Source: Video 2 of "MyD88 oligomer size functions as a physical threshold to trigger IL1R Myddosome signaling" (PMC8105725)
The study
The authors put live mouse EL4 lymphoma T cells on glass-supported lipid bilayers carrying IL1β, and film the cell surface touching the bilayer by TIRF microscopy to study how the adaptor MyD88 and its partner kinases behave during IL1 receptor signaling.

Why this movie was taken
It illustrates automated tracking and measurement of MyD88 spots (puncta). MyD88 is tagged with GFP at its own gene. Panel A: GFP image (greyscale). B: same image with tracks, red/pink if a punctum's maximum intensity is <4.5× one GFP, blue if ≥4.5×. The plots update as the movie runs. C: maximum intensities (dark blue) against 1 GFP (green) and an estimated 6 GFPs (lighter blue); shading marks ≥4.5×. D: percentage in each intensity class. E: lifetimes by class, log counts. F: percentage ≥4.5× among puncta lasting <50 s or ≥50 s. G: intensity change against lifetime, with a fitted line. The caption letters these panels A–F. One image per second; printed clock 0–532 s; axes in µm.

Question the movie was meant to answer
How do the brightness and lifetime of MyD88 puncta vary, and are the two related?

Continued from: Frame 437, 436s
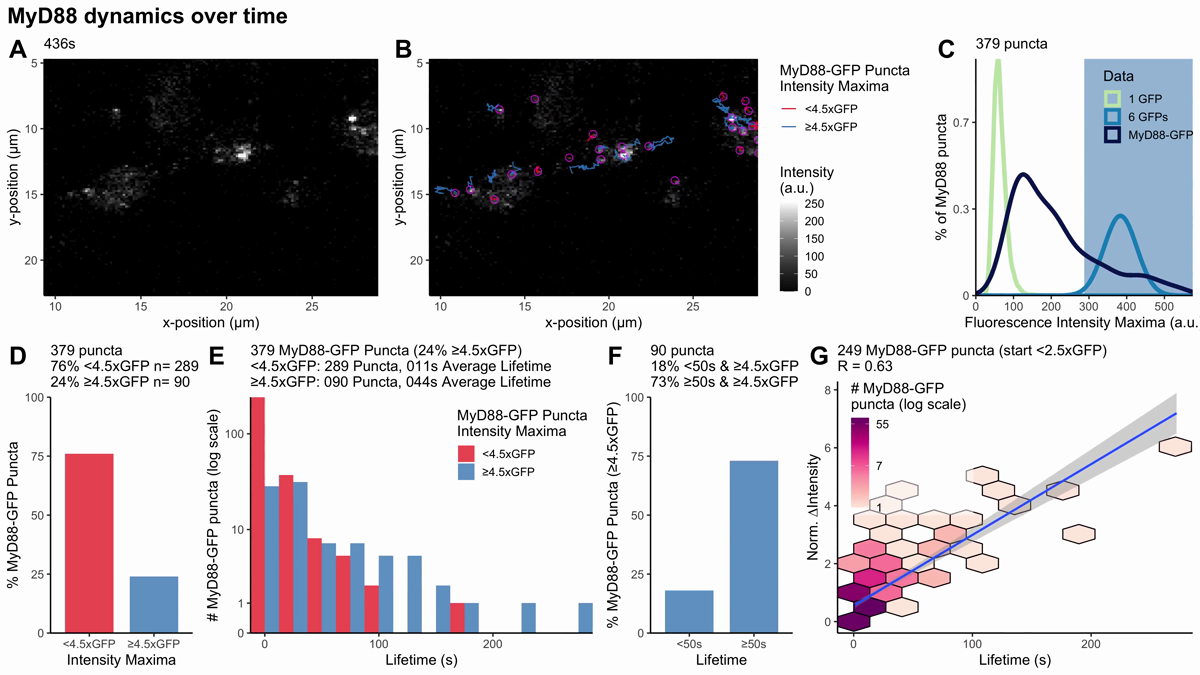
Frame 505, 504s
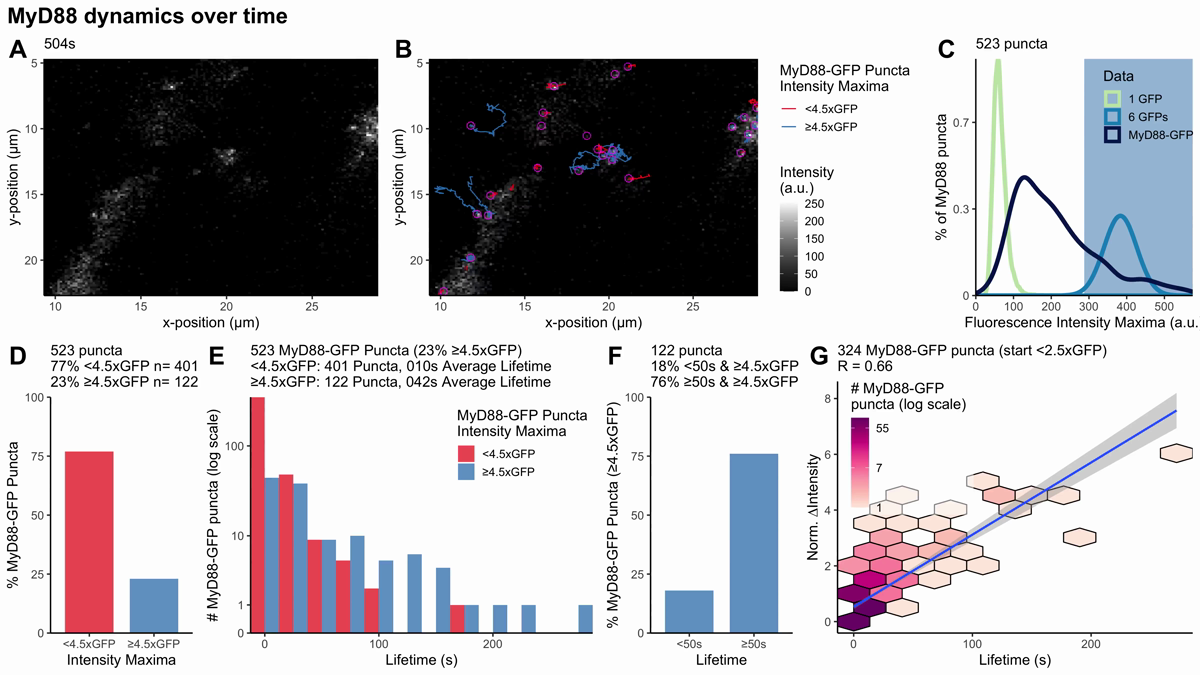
The cells are opening a new stretch of membrane contact, and MyD88 oligomers form there soon after. From about 440–447 s a faint arm of diffuse MyD88 appears off the row of contacts, and by 459 s it joins the contact that includes the middle cell, through spreading or a newly landed cell. Small puncta follow from 469 s, and one whose track is marked as large is followed from 484 s, fitting recruitment to newly engaged IL1β-bound receptors. The broad patch above the row also keeps seeding small puncta. After about 480 s the joined contact loses roughly half its diffuse signal and some of its tracked puncta, and one of its large assemblies fades while still tracked. The dense cluster dims by more than half, through membrane lifting or MyD88 loss.

Seeding rises to 144 new tracks from 108, but 112 are net additions to the small class. In the ≥50 s class, large puncta probably rise from about 30 to 35–39 with few new small exceptions, lifting their share to 76%. More dim-start assemblies with gains near 4.5 now exceed 100 s, raising R to 0.66. Young large newcomers probably explain their average slipping to 42 s, against 10 s for small ones.

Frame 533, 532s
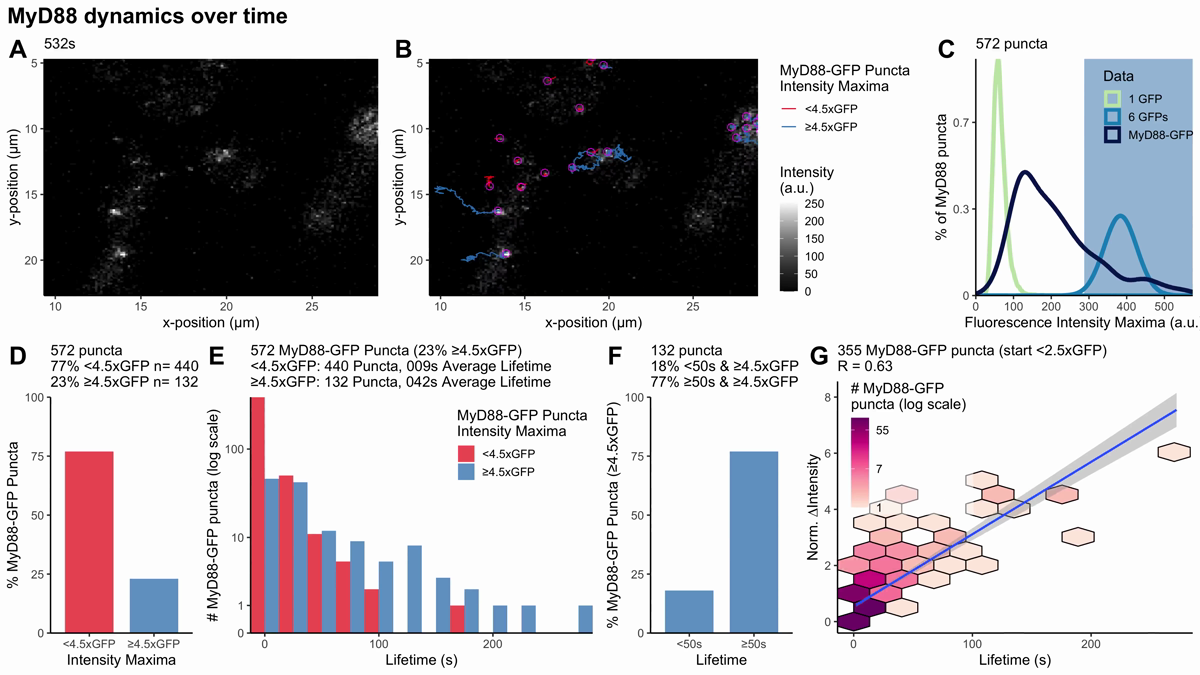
The cells are still shifting and opening contacts at the end of the movie, and their MyD88 assemblies keep the same size-survival pattern. Two large-class assemblies move about 1–2 µm in the direction of the dense cluster: one in the recently opened arm, and one at the edge of the contact it joined, tracked since about 406 s. The arm's diffuse MyD88 shifts the same way while it shrinks, so whole-cell movement probably carries both. An isolated large-class assembly that outlasted its diffuse patch loses its track near 514 s, after about 97 s and long dimming, through disassembly, internalization or membrane lifting. From about 500–505 s the contact on the far side of the cluster extends its own arm of diffuse MyD88, whose tip brightens after about 520 s. One brief small punctum is tracked there near 528–530 s, so this membrane has barely begun to nucleate oligomers.

Of 49 new tracks, 39 are net additions to the small class. Large puncta make up 77% of those lasting ≥50 s but only 18% of briefer ones, and average 42 versus 9 s. R ends at 0.63, so growth and lifetime are related but loosely: most seeds are small and brief, yet some small oligomers persist. Stabilization at Myddosome size fits, but longer-lived assemblies also have more time to grow, so this correlation alone cannot prove it.

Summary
IL1β on the bilayer engages IL1 receptors in the established pathway, and their TIR domains recruit MyD88, which oligomerizes into a platform for IRAK kinases. These T cells already held MyD88 puncta at 0 s, and by 12 s all three contacts had produced tracked ones. Most began as small oligomers and stayed small. A few grew into the Myddosome range while watched, one by 26 s and another by 36–38 s, then gained little more. New contacts repeated the sequence: one spread from about 45–50 s, nucleated a dim punctum at 69 s, and that punctum brightened several-fold by about 92 s. Large assemblies averaged 8 s at 26 s, 26 s at 114 s and 43 s by 232 s, while small ones stayed near 9–11 s. Growth and persistence therefore became separate phases: the highest-gain assembly, probably the one born at 69 s, aged from about 97 to 163 s with little further gain, and dimmed before its track ended. Seeding sped up after about 255 s as contacts spread or formed, including one from about 210 s and an arm that appeared from 440–447 s and held puncta by 470 s. By 532 s, 572 puncta had been scored, 132 of them large.

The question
Brightness and lifetime both vary widely, and they are related, but loosely. At 532 s, 77% of puncta stayed below 4.5× GFP and averaged 9 s, while the 23% above it averaged 42 s. Large puncta made up 77% of those lasting ≥50 s but only 18% of briefer ones. Among dim-start puncta, gain correlated with lifetime (R = 0.63), leaving most of the variation unexplained. The movie answers the descriptive question clearly: 26 s shows no class difference, and 114, 232 and 532 s show it emerging. It only partly supports size causing stability, because long-lived puncta have more time to grow and some lifetimes were unfinished.

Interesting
1. Growth saturates while assemblies persist (62–164 s). Limited receptor or MyD88 supply, or capping by IRAK4, could set final size. Two of the study's other movies bear on this. In the FRAP movie, bleached puncta stayed dark for about 60 s while unbleached neighbours stayed bright, so exchange is slow. In the knockout movie, MyD88 puncta in IRAK4-KO cells kept brightening to 1500 s, while wild-type and IRAK1-KO puncta faded. I am therefore fairly sure that IRAK4 helps limit growth, though those movies show only a few cells. Test by titrating IRAK4 and following single puncta.

2. Size and fate sometimes disagree. One subthreshold assembly reached about 165 s by 368 s, while at 532 s roughly 95 of 132 large puncta had recorded lifetimes under 50 s. Kinase loading might decide survival. I am fairly sure of the pattern but not the cause: unfinished tracks, membrane lifting and crowding contribute. Test with two-colour IRAK4 or IRAK1 imaging and sparse ligand.

3. The commonest maximum falls from near 200 units (26 and 114 s) to about 150 (232 s) and 130 (532 s) as seeding quickens. New contacts may start more small oligomers, or local MyD88 may be depleted. I have low confidence in the cause, because photobleaching would look similar. Test by varying exposure and comparing contacts aligned to landing time.

